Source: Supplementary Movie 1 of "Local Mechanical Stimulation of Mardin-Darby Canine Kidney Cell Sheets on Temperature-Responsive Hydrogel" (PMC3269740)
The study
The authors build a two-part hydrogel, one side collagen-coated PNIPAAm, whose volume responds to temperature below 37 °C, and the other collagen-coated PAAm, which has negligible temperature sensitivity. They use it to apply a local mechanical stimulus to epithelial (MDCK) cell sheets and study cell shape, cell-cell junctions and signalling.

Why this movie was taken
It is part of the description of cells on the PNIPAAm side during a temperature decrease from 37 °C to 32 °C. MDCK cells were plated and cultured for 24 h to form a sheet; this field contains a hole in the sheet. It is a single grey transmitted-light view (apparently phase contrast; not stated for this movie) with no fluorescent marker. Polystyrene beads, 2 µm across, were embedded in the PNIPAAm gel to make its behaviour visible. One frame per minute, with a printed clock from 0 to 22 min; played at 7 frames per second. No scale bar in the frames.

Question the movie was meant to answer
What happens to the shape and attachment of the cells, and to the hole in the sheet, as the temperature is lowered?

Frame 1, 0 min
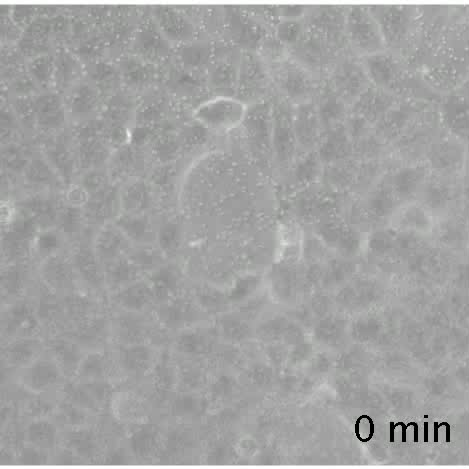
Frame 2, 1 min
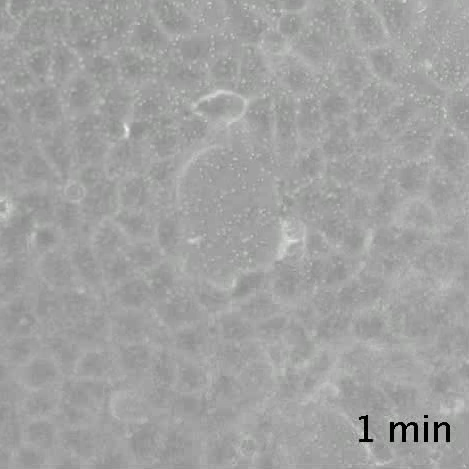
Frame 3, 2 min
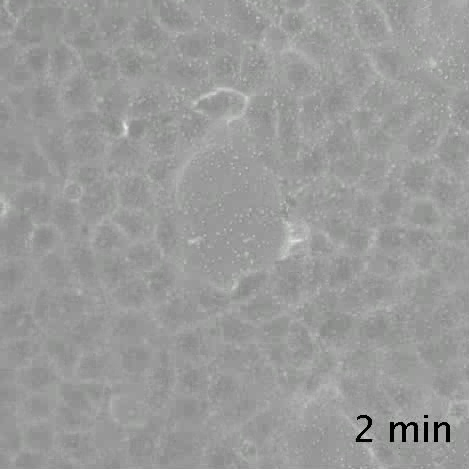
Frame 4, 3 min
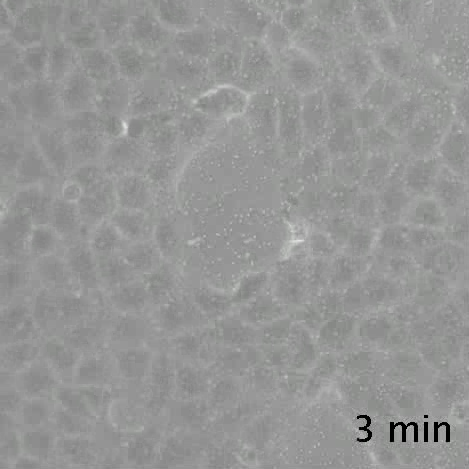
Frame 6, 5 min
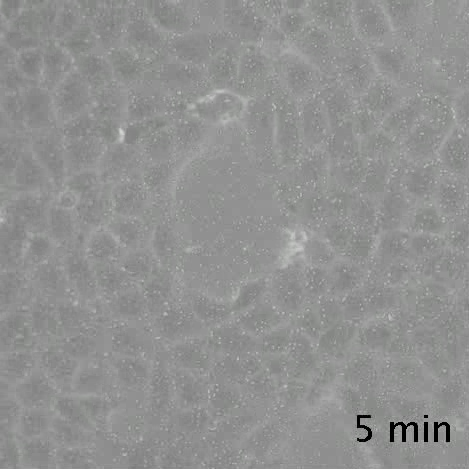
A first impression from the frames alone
The ring above the hole collapses into a branched star while the hole enlarges and the strip between them fades. Frames show a smooth open ring with a dark, cell-like interior whose rim breaks up by about 5 min, fills mostly between 8 and 12 min and becomes star-shaped with bright arms and a small knob by 17-20 min. The gel is being stretched throughout, so a structure that shrinks does the opposite of its substrate. Passive deformation should have enlarged it. Inference: a cell or small cell group loses its basal spread and contracts, folds or starts to extrude, pulling in its lower border so that the bare area reaches nearly to its base. Closure of a small gap is less likely because the interior starts darker than bare gel, but is not excluded.

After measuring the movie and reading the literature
One edge patch crumples while its sheet stretches
While a swelling gel stretched a sheet of kidney cells by about a third in area, one bright-rimmed patch beside a hole in the sheet (1 seen, in 1 movie) drew its sides inward and crumpled into a star, with its two ends still fixed to the gel.

This is one structure in one movie, and its cause cannot be tested here: there is no marker, z-stack, inhibitor or unstretched hole for comparison.

What is seen is firm. The gel carries the field to 1.33 times its starting area, also near the ring. With that stretch undone, an attached cell should stand still, and ordinary junctions do: 66 junction-to-junction gaps keep a median ratio of 1.01, and none falls below 0.69. The ring's opening falls to about 0.39 on one line and to nothing on another. Its upper and lower rims approach each other while its left and right ends stay almost fixed to the gel. Its interior brightens by 19.3 grey levels; the largest rise among 35 control cells is 3.3. No other place in the field changes as strongly. The strip between ring and hole fades to about a third of its starting contrast, even after allowing for changes in overall contrast, but does not become quite equal to bare gel.

Some measurements limit the claim. The outer extent of the bright structure falls only to 0.71 in gel coordinates and barely on screen, and noisy segmentation gives 2 of 35 control cells ratios as low. The hole grows mainly because the gel grows: its side edges are fixed in gel coordinates. Focus, contrast and stage jumps disturb the first minutes and frames 8-9. My stretch is also lower than that of most cells plotted in Figure 4C.

The reading I favour is a weakly attached margin cell, or a few, whose free sides retract between held points. That it is a cell, that it lost adhesion, and that it contracts are inferences. It is unusually bright from the first frame, so it may already have been dying, and stretch may only have finished the process. Extrusion by neighbours is not supported: the surroundings move inward by 0.38 px on average, within the range of eight control places. A second gap closing fits poorly with the dark interior at the start.

The authors printed both states in Figure 4A without comment, and describe cells as adhered and enlarging. Figures 5 and 7 show no equivalent that I could identify. The PAAm movie lacks such a collapse but is not a matched control. The nearest paper reports contact rupture in strongly stretched MDCK islands. What remains new is a single time course of an already familiar kind of failure.

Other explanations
1. An already dying or dead cell, or its remnant, crumpling; about 25%. For: abnormally bright rim from frame 1, lumpy arms, another bright clump on the right of the hole. Against: smooth ring and cell-like dark interior at the start. No viability test possible.
2. Closure of a second small gap; about 5%. For: both rims move inward. Against: interior starts darker than bare gel (-6.7 vs -2.0) and ends as bright lumps.
3. Extrusion by neighbours; about 5%. For: phase-bright end state. Against: no inward movement above the control range, pinned star shape.
4. Focus or compression artefact; about 3%. For: jumps at frames 1-6 and 8-9. Against: 0 of 35 control cells brightens similarly and 0 of 66 control gaps closes to 0.4.
5. Loose floating debris; about 2%. Against: both ends stay registered to the gel, unlike drifting bodies in Movie 2.

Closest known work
NEAREST: PMC13370384 (opened, keyword passages; 2026 preprint): MDCK islands under 38% linear stretch at about 4% per min show cell-cell contact ruptures, fewer with 10 uM blebbistatin. Same: MDCK, slow biaxial stretch, local failure. Differs: gaps scored before and after, larger strain. LEFT AS NEW: minute-by-minute view of one margin structure closing between gel-fixed ends at about 12-33% area stretch; one example only.
PMC3269740 (source, opened): same field; both states printed, not described.
PMC3929719 (opened, keyword passages): stretch-induced detachment of A549 cells depends on actin and stiffness; population assay, other cell type.
PMC10165398 (opened, keyword passages): HeLa cells losing adhesion contract over about 15 min, leaving retraction fibres; enzyme-triggered, no stretch.
PMC3531413 (abstract only): retraction of stretched fibroblasts in 3D.

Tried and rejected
Bright-pixel count in the ring region (540 to 448): uninformative, mixes early contrast loss with later filling. Convex outline as proof of shrinkage: rejected, because 2 of 35 control areas are as low. My earlier reading that strip fading is largely lost contrast: rejected after normalising. Several sites collapsing alike: rejected. Neighbour convergence: tested, not above control range; the first attempt failed on a software error and was rerun. Automatic hole-area segmentation: not attempted, because bare gel and thin lamella are nearly equal in grey.

